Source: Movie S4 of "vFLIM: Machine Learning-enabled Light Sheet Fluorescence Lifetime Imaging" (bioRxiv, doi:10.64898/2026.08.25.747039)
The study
The authors build a light sheet microscope that measures fluorescence lifetime in volumes over time, with machine-learning software to compute lifetimes, and test it on beads, zebrafish and Drosophila.

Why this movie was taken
It tests two-excitation time-lapse lifetime imaging combined with photoconversion. It shows the head (hindbrain region) of a live zebrafish larva, 4 dpf (the imaging table says 4-5 dpf), carrying fli1a:RFP-CAAX (red marker, blood vessels) and mpeg1:Dendra2 (green-to-red photoconvertible marker, macrophages). Tissue autofluorescence is also detected. Left panel: 488 nm excitation; right panel: 560 nm excitation, same volume, acquired sequentially. Both are 3D renderings. Colour gives lifetime (0.5 ns blue to 4.5 ns red) and brightness gives intensity; colour does not mean emission colour. Halfway through, an external 375 nm laser is applied broadly to photoconvert Dendra2; labels below mark pre- and post-photoconversion. One volume every 2 min (66 planes, 2 µm apart); printed clock 0 to 114 min. Scale bar 30 µm.

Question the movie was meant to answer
How do the signals and lifetimes in the two excitation channels compare before and after photoconversion, and can the labelled structures be told apart over time?

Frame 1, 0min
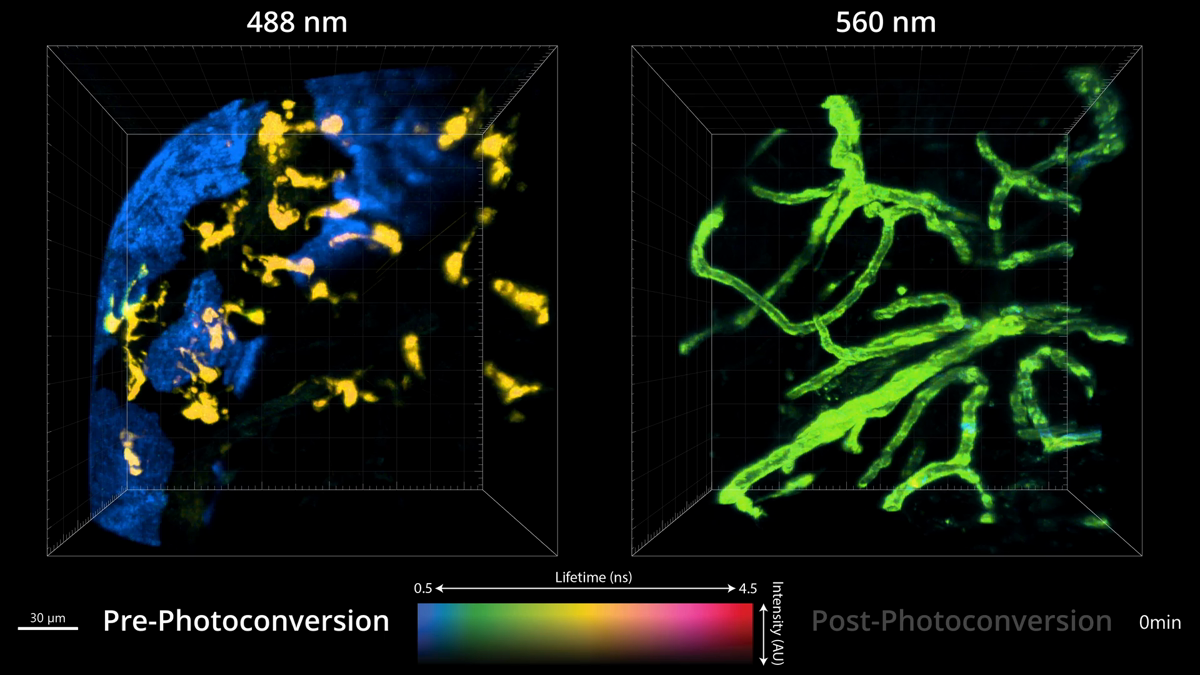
This is the hindbrain region of a living larva, where endothelial tubes carry blood through the brain and macrophages patrol the tissue, taking up debris and microbes. mpeg1 also labels microglia, so some of these cells may be brain-resident. In the 560 nm channel, membrane-anchored RFP outlines endothelial cells as a connected network of thick trunks and fine branches, several with brighter walls around a dimmer lumen, at roughly 1.5 ns.

In the 488 nm channel, Dendra2 fills the macrophages at about 2.5 ns. Some are compact, others elongated or branched with rounded bulges, shapes typical of motile, surveying cells. Short-lifetime sheets are autofluorescent tissue, probably skin or pigment cells at the head surface. Pinkish or greenish tints where macrophages overlap them may be mixed signal rather than altered Dendra2.

Dendra2 is still essentially in its green form: almost all macrophages that shine under 488 nm are missing under 560 nm. One exception is a compact macrophage near the inner tip of an autofluorescent sheet, which coincides with a bright 560 nm spot of vessel-like lifetime, so it may hold RFP rather than red Dendra2. Violet light is known to cleave Dendra2's backbone beside the chromophore and extend its conjugation, letting 560 nm excite it. The coming 375 nm exposure should therefore bring macrophages into the vessel channel, testing whether lifetime can still separate them from RFP.

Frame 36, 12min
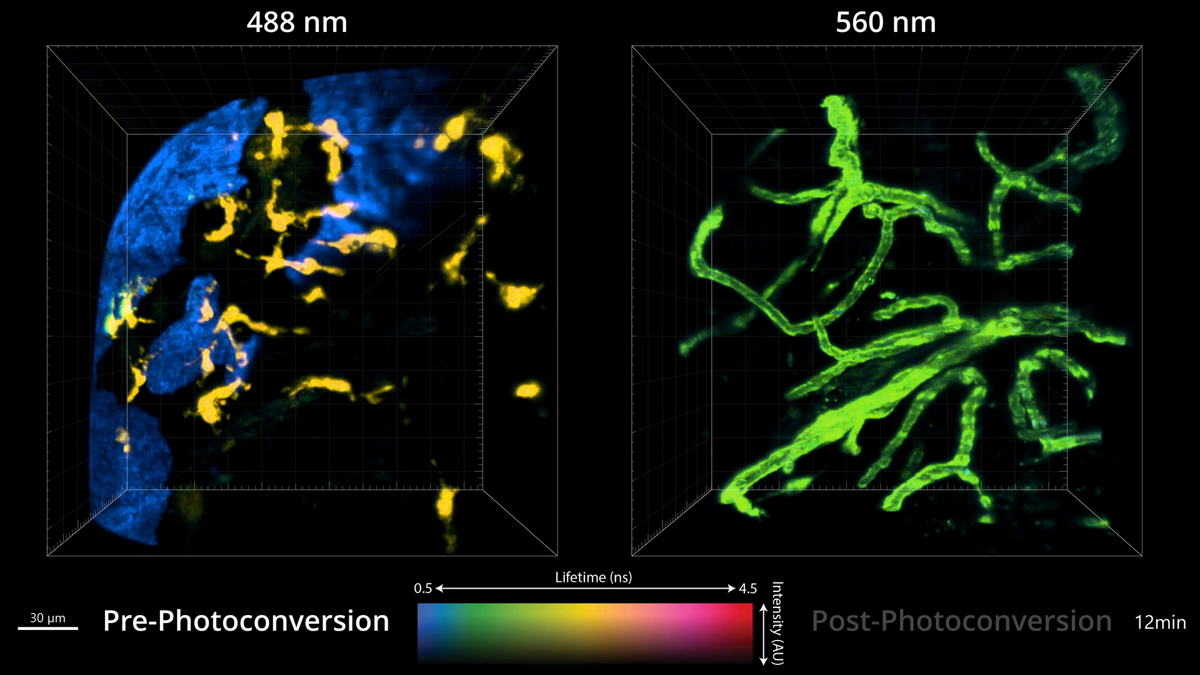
The macrophages are patrolling at quite different paces, while the vessels keep the same layout. One spindle-shaped cell deeper in the head barely moves for the first 2 min, stretches along its future path, then travels roughly 75 µm in projection by 12 min. Its fastest stretch, about 9 µm/min between 4 and 10 min, is quick for a macrophage; those wandering near the embryonic aorta average 2.2-2.4 µm/min [PMC8115330]. Actin pushing the front and myosin contracting the rear probably drive it, perhaps along a tissue boundary or toward a cue; none of these is visible here.

Most others stay near their places and remodel. One beside the autofluorescent sheet sends out a long process, while another toward the volume's edge retracts its arms and becomes compact, as expected of cells sampling their surroundings.

The compact macrophage near the sheet's tip keeps its bright 560 nm spot. The spot moves with the cell and stretches into a lobe on its leading side, toward a thin vessel, so chance overlap is unlikely. Its vessel-like lifetime suggests engulfed endothelial RFP. The other macrophages stay near background under 560 nm and Dendra2 stays near 2.5 ns under 488 nm, so repeated imaging has not appreciably photoconverted it.

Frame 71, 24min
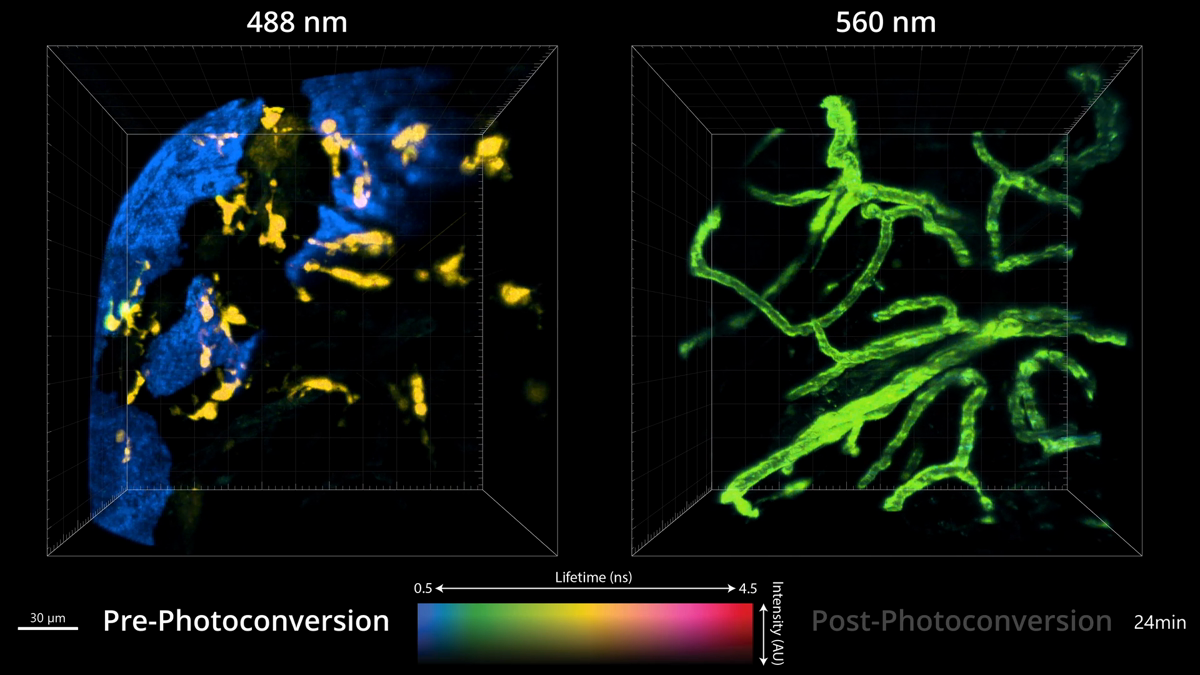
The fast macrophage, probably the one tracked earlier, now reverses. It pauses until about 14 min, sends a thin process back the way it came by 16 min, then follows that process for roughly 55 µm at about 6-8 µm/min, slowing by 24 min and leaving a faint trailing strand. A new front forming at the old rear suggests its actin-myosin polarity flipped, as in searching cells, and argues against a steady pull in one direction.

Elsewhere, the cell beside the autofluorescent sheet pulls in its long process by about 18 min, and a branched neighbour becomes a smooth rod. Another loses contact with its neighbour around 16 min and shifts along the sheet. It looks pinker there, but truly mixed photons should shorten the apparent lifetime, so this is more likely overlay blending. One rounded cell at the volume's edge dims, probably by leaving the imaged depth.

The compact macrophage with the 560 nm spot drifts toward the thin vessel. By 20-24 min its body narrows and points at the vessel wall, and the spot shrinks and is drawn into a short strand between wall and cell. The macrophage may be touching or pulling on endothelium, or its cargo may be sliding into a leading process. The vessels themselves stay put.

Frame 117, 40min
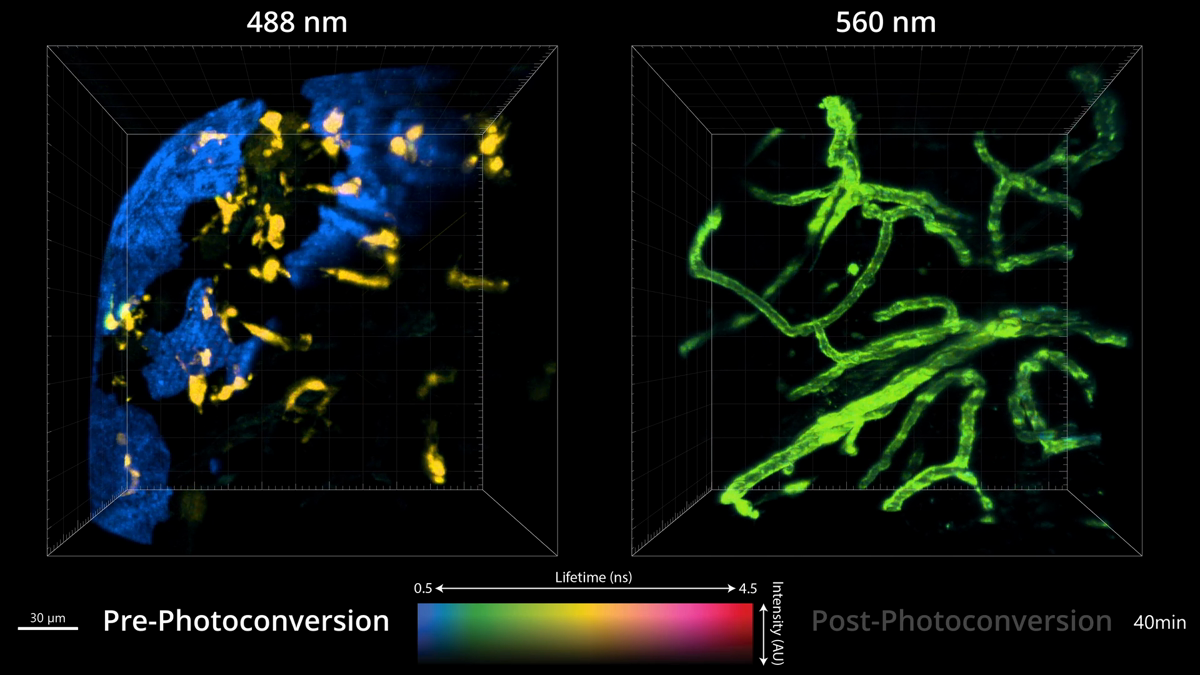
The lower fast macrophage, probably the one that reversed earlier, turns again. It pushes a thin process along its faint strand by 26 min and follows it for about 50 µm at roughly 6 µm/min. It rounds up by 32 min, pauses, then re-elongates and is already heading back by 40 min. Repeated shuttling fits local search, perhaps along a permissive track.

Nearby, an arched macrophage curls into a ring with fine branches, possibly around an unlabelled object, and another stretches away from the autofluorescent tissue.

The small macrophage tethered to the thin vessel probably squeezes past it. Until 34 min it points at the wall, joined to it by a fine strand of vessel-like lifetime. By 36 min it is gone from that side, and a compact cell carrying a bright 560 nm spot lies about 20 µm away across the vessel, rounding up clear of the wall by 38-40 min. The spot again lies wholly within the macrophage and keeps the vessels' lifetime, near 1.5 ns. It is probably engulfed, RFP-bearing endothelial material, which zebrafish wound macrophages are known to contain [PMC6028026]; RFP made by the cell itself is also possible. Premature Dendra2 conversion is unlikely, because comparably bright macrophages lack such spots. The vessel network is unchanged.

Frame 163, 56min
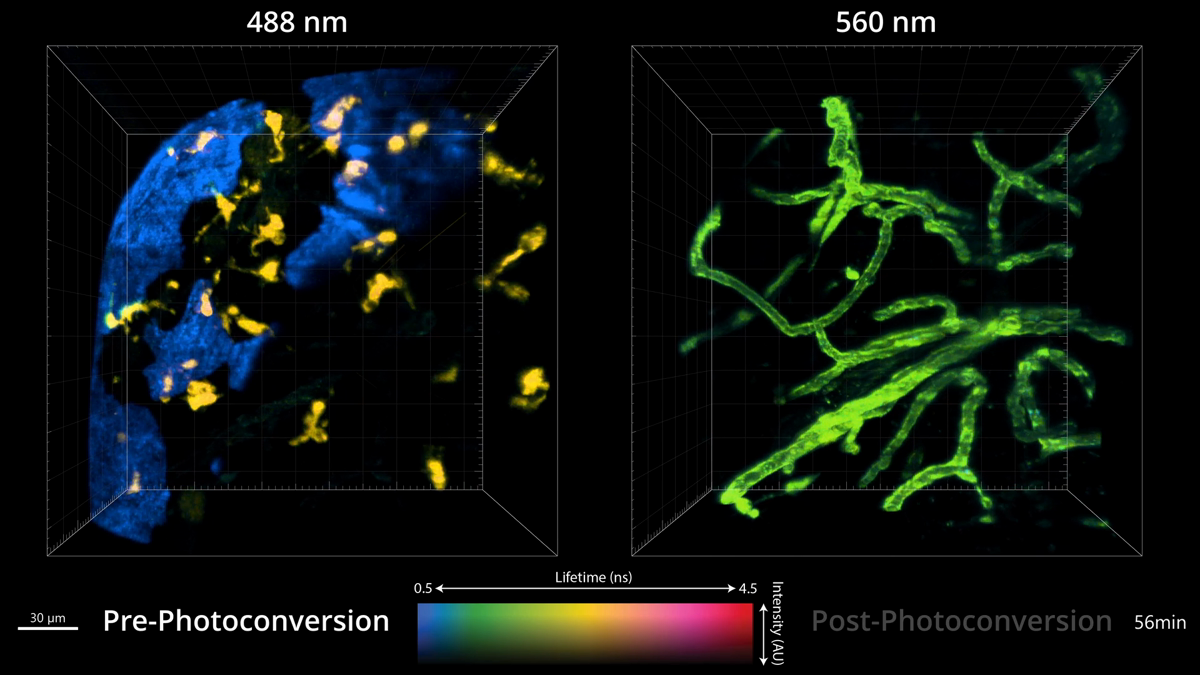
The macrophages keep surveying by remodelling, and the one that had curled into a ring now opens up. It pushes a branched process outward by 44 min, moves its bulk into that process as the loop disappears by 48 min, and ends as a short, branched cell. No swelling or dark vacuole remains, which weakens my suggestion that it was enclosing an object; it may simply have been spreading around tissue.

The shuttling macrophage keeps to its path: it comes back about 25 µm between 40 and 44 min, runs out about 40 µm by 52 min (roughly 5 µm/min), then turns once more. Such repeated turns on one line make a permissive track or local confinement more likely than a steady cue. The spindle below the autofluorescent sheet gathers into its leading end, rounds up by 48 min and re-extends in a new direction, consistent with a reset of its actin polarity. Two cells at the volume's edge brighten within minutes, too fast for new Dendra2 synthesis, so they probably moved into the imaged depth.

The 560 nm spot stays within its compact macrophage, which now barely moves, and keeps the vessels' lifetime, as RFP-bearing cargo would. Vessel layout and Dendra2 lifetime are unchanged before conversion.

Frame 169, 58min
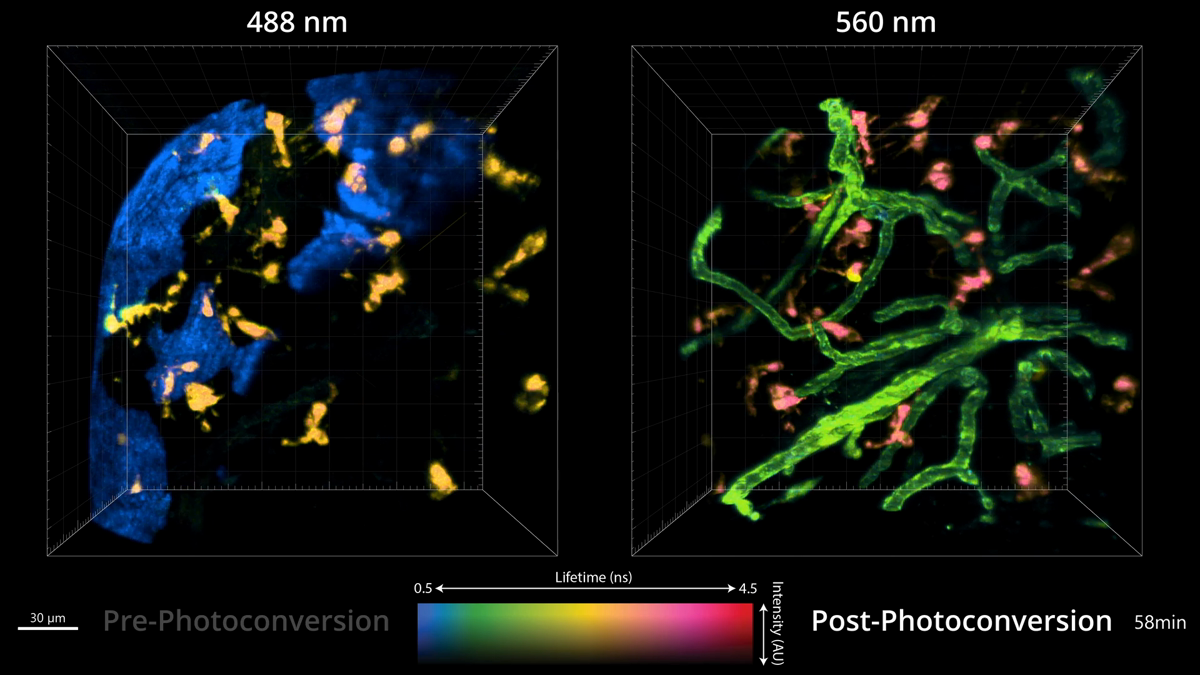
The violet exposure has converted part of the macrophages' Dendra2 to its red form. Under 560 nm, cell bodies and processes now appear throughout the volume, matching the shapes and positions seen under 488 nm. Such a change within 2 min fits chromophore chemistry in existing protein; new synthesis or mass immigration would be too slow. Conversion is incomplete, since the same cells still shine under 488 nm. Their slightly longer lifetime there, nearer 2.7 ns, probably reflects a contribution from red Dendra2.

Converted Dendra2 reads about 2.9-3.4 ns, while endothelial RFP stays near 1.5 ns, so lifetime separates the two cell types within one channel. The vessels step down in brightness, after already losing about a quarter over the preceding hour, so RFP is probably bleaching, though display scaling may add to the step; their layout is intact.

In the spot-bearing macrophage, the spot now reads an intermediate 2.3 ns beside a long-lifetime cell body. Its earlier vessel-like lifetime and movement with the cell favour RFP there, now mixed with red Dendra2. The macrophages keep their processes, showing no immediate collapse after illumination.

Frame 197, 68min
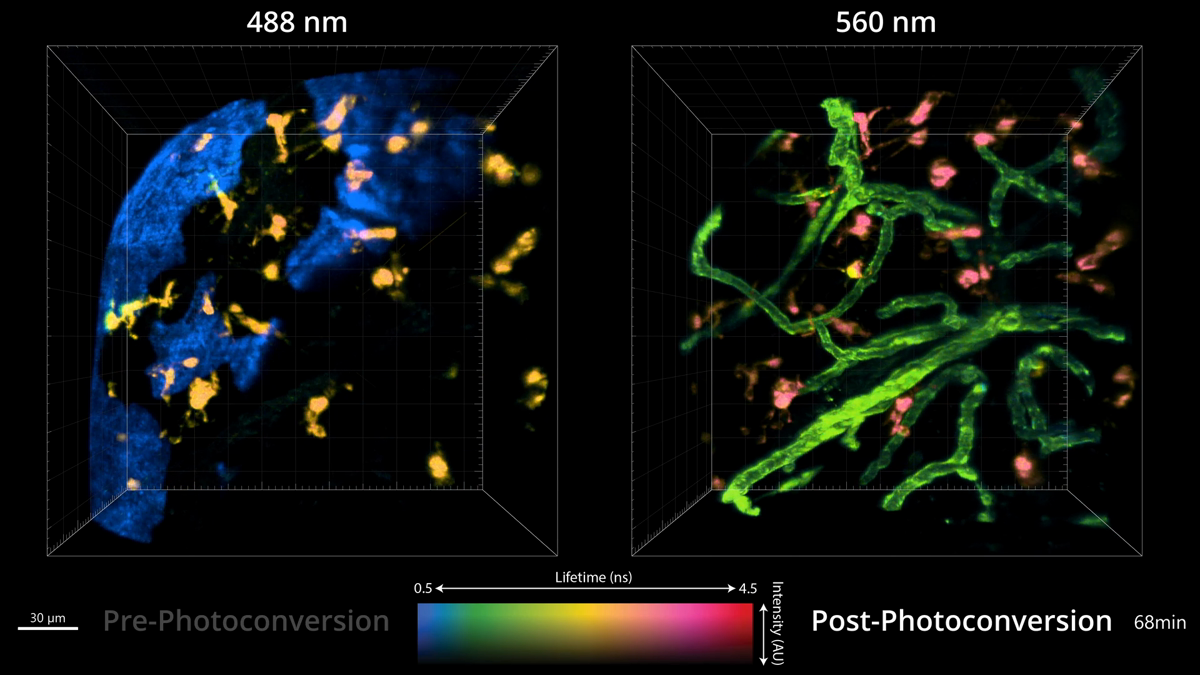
The macrophages keep surveying for at least 10 min after the violet exposure, so it has not visibly stopped their motility. The cell on the autofluorescent strip pushes a process with a bulbous tip along it within about 2 min, becomes a straight rod, then partly draws its thinning end back by 68 min. Its lobed neighbour just below pulls in its branches and is nearly round by 68 min. Deeper in the head, another withdraws its long foot, while the lowest cell, the earlier shuttler, briefly extends a process at 64 min and retracts it, gaining little ground. Actin-driven probing followed by contraction probably explains this; none repeats the earlier long runs.

The same reshaping appears under 560 nm, confirming that converted Dendra2 travels with its cells. Its long lifetime and brightness show no clear decline, as expected of irreversible backbone cleavage in stable protein. Endothelial RFP stays near 1.5 ns, so the two cell types remain separable. The intermediate-lifetime spot stays with its macrophage, which fits RFP-bearing cargo mixed with red Dendra2.

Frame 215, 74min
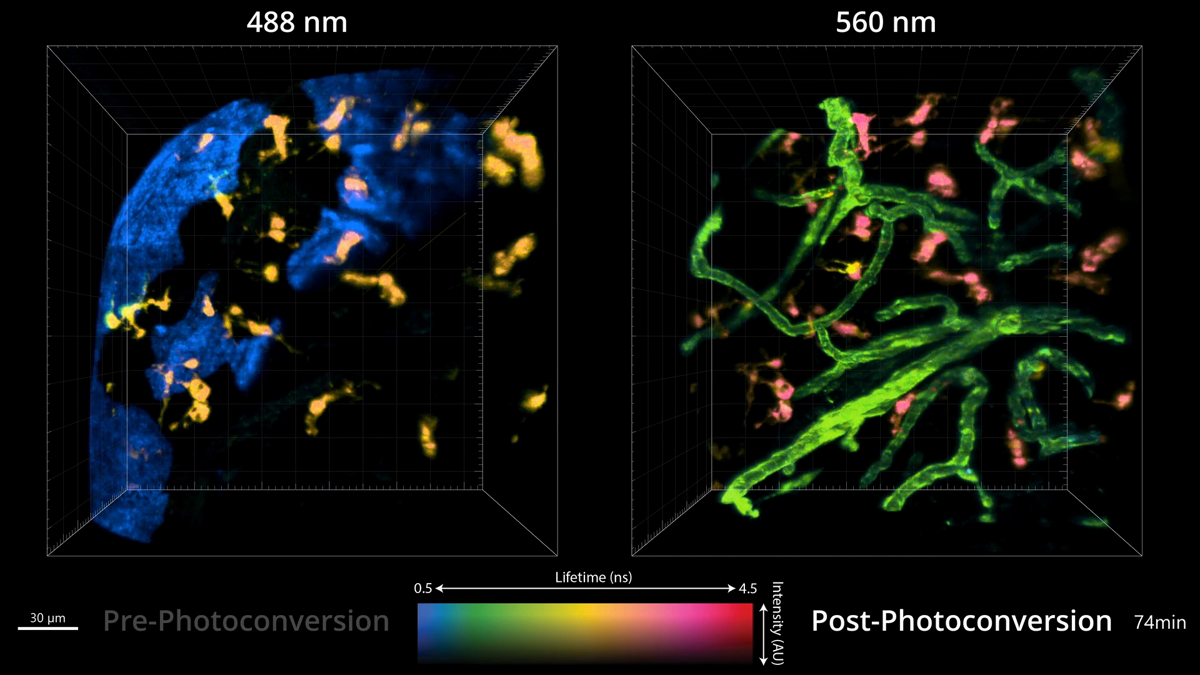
The macrophages are re-aiming, with new fronts replacing old ones within minutes. The rod on the autofluorescent strip sprouts a side process by 70 min, moves its bulk into it by 72 min and has pulled in its former arm by 74 min. Its lobed neighbour throws out a process of roughly 20 µm between 70 and 72 min, and the branched cell deeper in the head withdraws its foot while extending the opposite way. Competing actin-rich fronts, with the loser retracted by myosin, probably explain these turns.

At the volume's edge, two rounded macrophage bodies brighten under 488 nm by 72 min and look joined into one large shape at 74 min, so they are one cell or two in contact, probably moving into view. Under 560 nm they are weak and read only 2.2-2.5 ns. Their 488 nm lifetime, 2.7-2.8 ns, matches the converted cells, which argues against mostly green Dendra2; they lie over a dim vessel, so mixing with its RFP more likely lowers the reading.

The intermediate-lifetime spot now shows fine branches at similar lifetime. That weakens my compact-cargo idea and suggests mixed fluorescence across much of the cell. The vessels are unchanged.

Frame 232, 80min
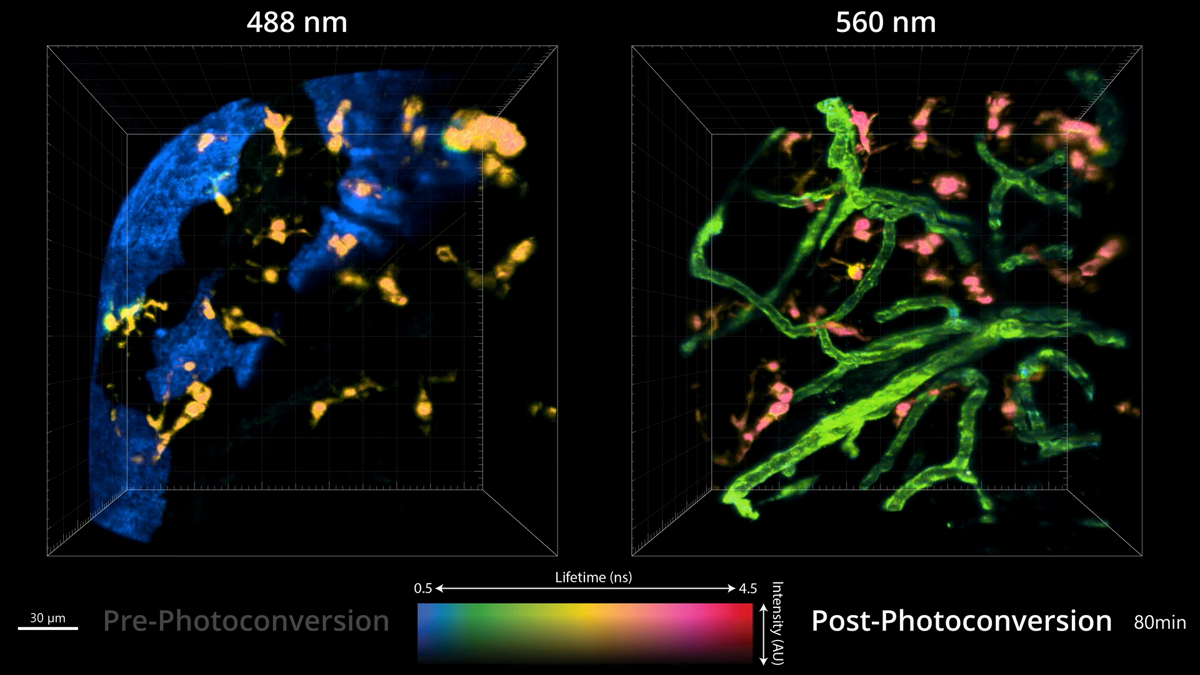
The macrophages are moving their bulk into newly built processes, most clearly at the volume's edge. The large cell or cell pair there sends a broad, dim lobe inward by 78 min and fills it by 80 min, advancing about 15-20 µm. This protrude-then-fill sequence fits actin-driven extension followed by rear contraction. As it moves off the dim vessel, its 560 nm lifetime rises to about 3 ns, like the other converted macrophages, which supports mixing with vessel RFP as the cause of its earlier low value.

Beside the deeper autofluorescent patch, a clustered macrophage pushes a thin strand about 30 µm outward, and both channels show it thickening. The lowest macrophage contracts, shifts roughly 15 µm by 76 min back along its old path, then sends out a fine new process, while the rod on the autofluorescent strip shortens into a compact, lobed body.

Converted Dendra2 still follows these shapes and remains separable from endothelial RFP near 1.5 ns. The vessels keep their layout, and the intermediate-lifetime cell remains unresolved.

